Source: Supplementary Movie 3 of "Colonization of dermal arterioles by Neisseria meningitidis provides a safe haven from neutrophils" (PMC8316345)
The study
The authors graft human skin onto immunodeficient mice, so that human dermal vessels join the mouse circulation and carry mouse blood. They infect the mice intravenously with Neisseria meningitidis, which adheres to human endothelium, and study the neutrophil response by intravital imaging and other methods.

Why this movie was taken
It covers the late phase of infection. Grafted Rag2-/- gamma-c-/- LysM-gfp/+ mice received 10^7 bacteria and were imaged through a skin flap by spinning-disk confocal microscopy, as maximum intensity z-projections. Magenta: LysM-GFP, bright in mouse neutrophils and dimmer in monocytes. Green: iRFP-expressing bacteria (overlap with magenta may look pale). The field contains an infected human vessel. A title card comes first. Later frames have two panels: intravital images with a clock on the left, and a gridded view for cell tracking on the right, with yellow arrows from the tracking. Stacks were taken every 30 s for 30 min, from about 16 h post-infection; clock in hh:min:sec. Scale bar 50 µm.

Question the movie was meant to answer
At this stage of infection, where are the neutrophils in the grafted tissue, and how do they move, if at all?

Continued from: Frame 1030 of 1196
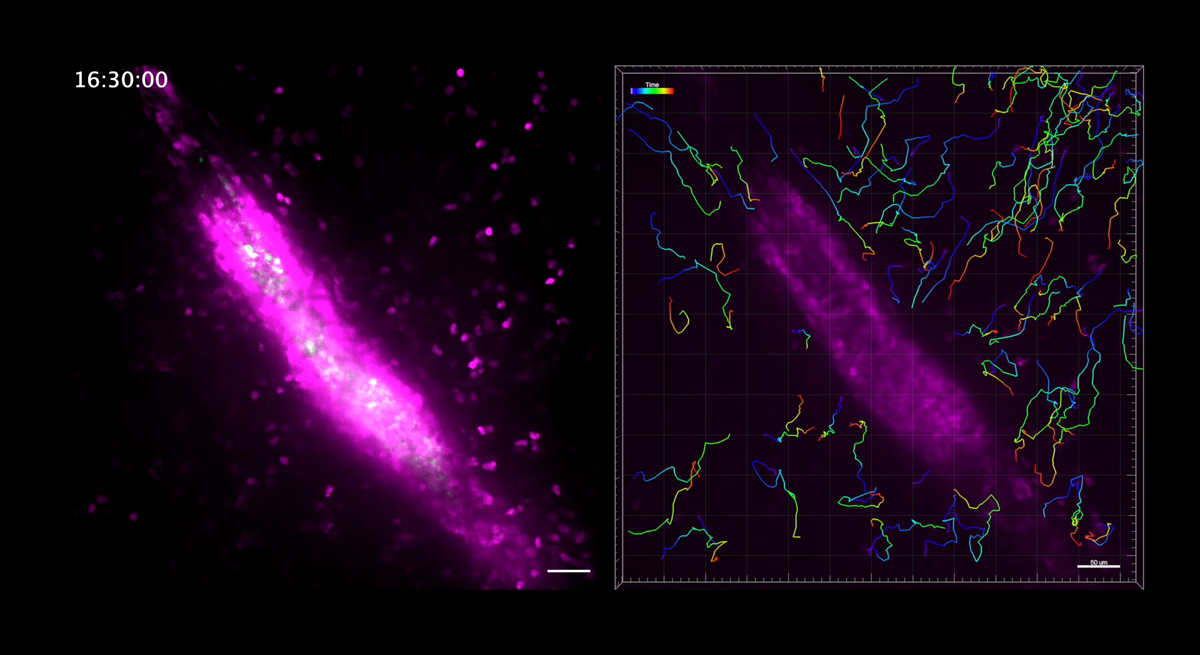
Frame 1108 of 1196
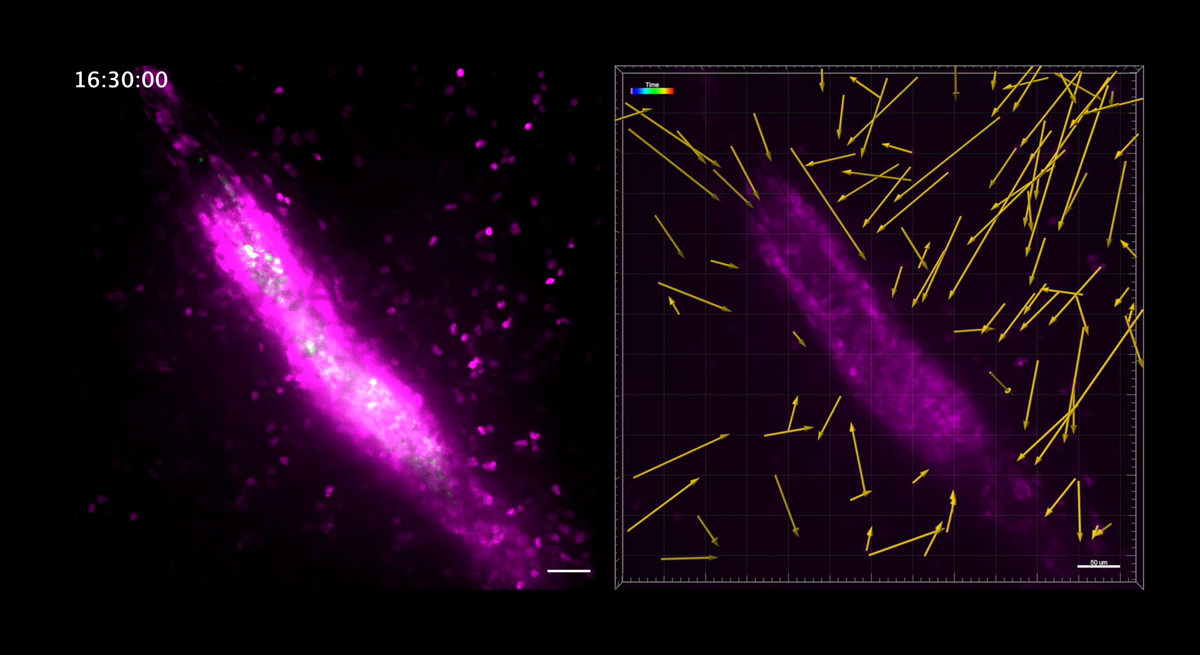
The neutrophils in the dermis are converging on the infected vessel, even though each one takes a winding route. No tissue time passes here; the tracks are replaced by arrows that appear to mark each cell's net displacement. On the populated side about nine in ten arrows end nearer the vessel than they began, and on the opposite side about eight in ten do, with a typical approach of some 40–50 µm. Opposite headings on the two sides argue against tissue drift. Only about six in ten point within 45° of the shortest line to the vessel; many run obliquely, and a minority run along it or away.

This looks like a biased random walk: cells turn often but drift up a gradient centred on the colonised vessel. Likely attractants include endothelial chemokines, complement C5a, bacterial formyl peptides and leukotriene B4 from neutrophils already there, none tested here. In zebrafish wounds, leukotriene B4 synthesis is switched on mainly in clustered neutrophils at the core rather than in migrating ones (PMC7372224). Cells approaching from the dermis could have left other vessels and be feeding a cuff outside this one, but most arrows stop short of the sheath, so entry remains unshown.

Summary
Human vessels in the graft carry mouse blood, so meningococci colonising human endothelium are met by mouse myeloid cells. By 16:00:00 after infection, LysM-GFP cells, mostly neutrophils, already form a dense sheath several hundred micrometres long around an iRFP-filled core. Recruitment was therefore well advanced before recording began. Inflamed endothelium probably holds them through adhesion molecules and chemokines, not tested here.

From 16:00:00 to 16:30:00, replayed in different views, the sheath persists while GFP over the upper core rises modestly, by about 15–20%. The meningococci rearrange locally, some in cell-sized bodies that creep by several micrometres, but neither stream along the vessel nor visibly spread into the dermis. This fits slow or blocked flow, and perhaps uptake by neutrophils.

Outside the vessel, travelling LysM-GFP cells crawl at about 4 µm per minute along winding paths. Throughout the recording their net displacements mostly point toward the infected vessel from both sides, as expected of a biased random walk up an attractant gradient. Entry into the sheath is not shown.

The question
At this stage neutrophils are massed around and over the bacteria in the infected vessel, with others scattered through the dermis (frames 196, 358 and 433). The dermal cells actively migrate on winding, sometimes looping tracks (frames 886 and 1030), with a net bias toward the vessel: about nine in ten net displacements end nearer to it (frame 1108).

The movie answers clearly that neutrophils accumulate at the vessel and that dermal cells move toward it on average. It answers only partly how many lie inside the lumen, in the wall or outside it, because projections lack a wall marker. Sheath cell movement is largely untracked, and arrival at the sheath and the guiding signal remain unproven.

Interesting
Meningococci form rounded bodies 7–10 µm across that brighten, fade and sometimes shift past each other (frames 433–670). They could be loaded neutrophils or compact colonies. Most show no extra GFP, though the sheath's glow could hide it. In the same graft model at 24 h, vessels often held bacteria together with infiltrating cells, and neutrophils commonly contained bacteria (PMC3554624), so I lean toward uptake with low confidence. High-resolution stacks with membrane, nuclear and phagosome-pH markers would distinguish them.

LysM-GFP starts as two flanks with little iRFP, and the core later looks filled (frames 196, 358 and 886). A perivascular cuff might be advancing inward, or luminal cells piling up. The rise is real but small, one flank brightens about as much, and the brightest dermal cells also gain brightness, so saturation, focus or display may explain much of it. Labelling human CD31 and basement membrane, with optical sections, would test it.

Dermal cells are about three times more numerous on one side, where some paths bundle (frame 1030), and the inward bias weakens in the last ten minutes (frame 886). Cells may leave neighbouring vessels and follow matrix fibres toward the infected one; confidence is low. Perfusion dye, collagen imaging and photoconversion could trace their origin, and blocking CXCR2, C5aR1 or leukotriene B4 receptors would test guidance.

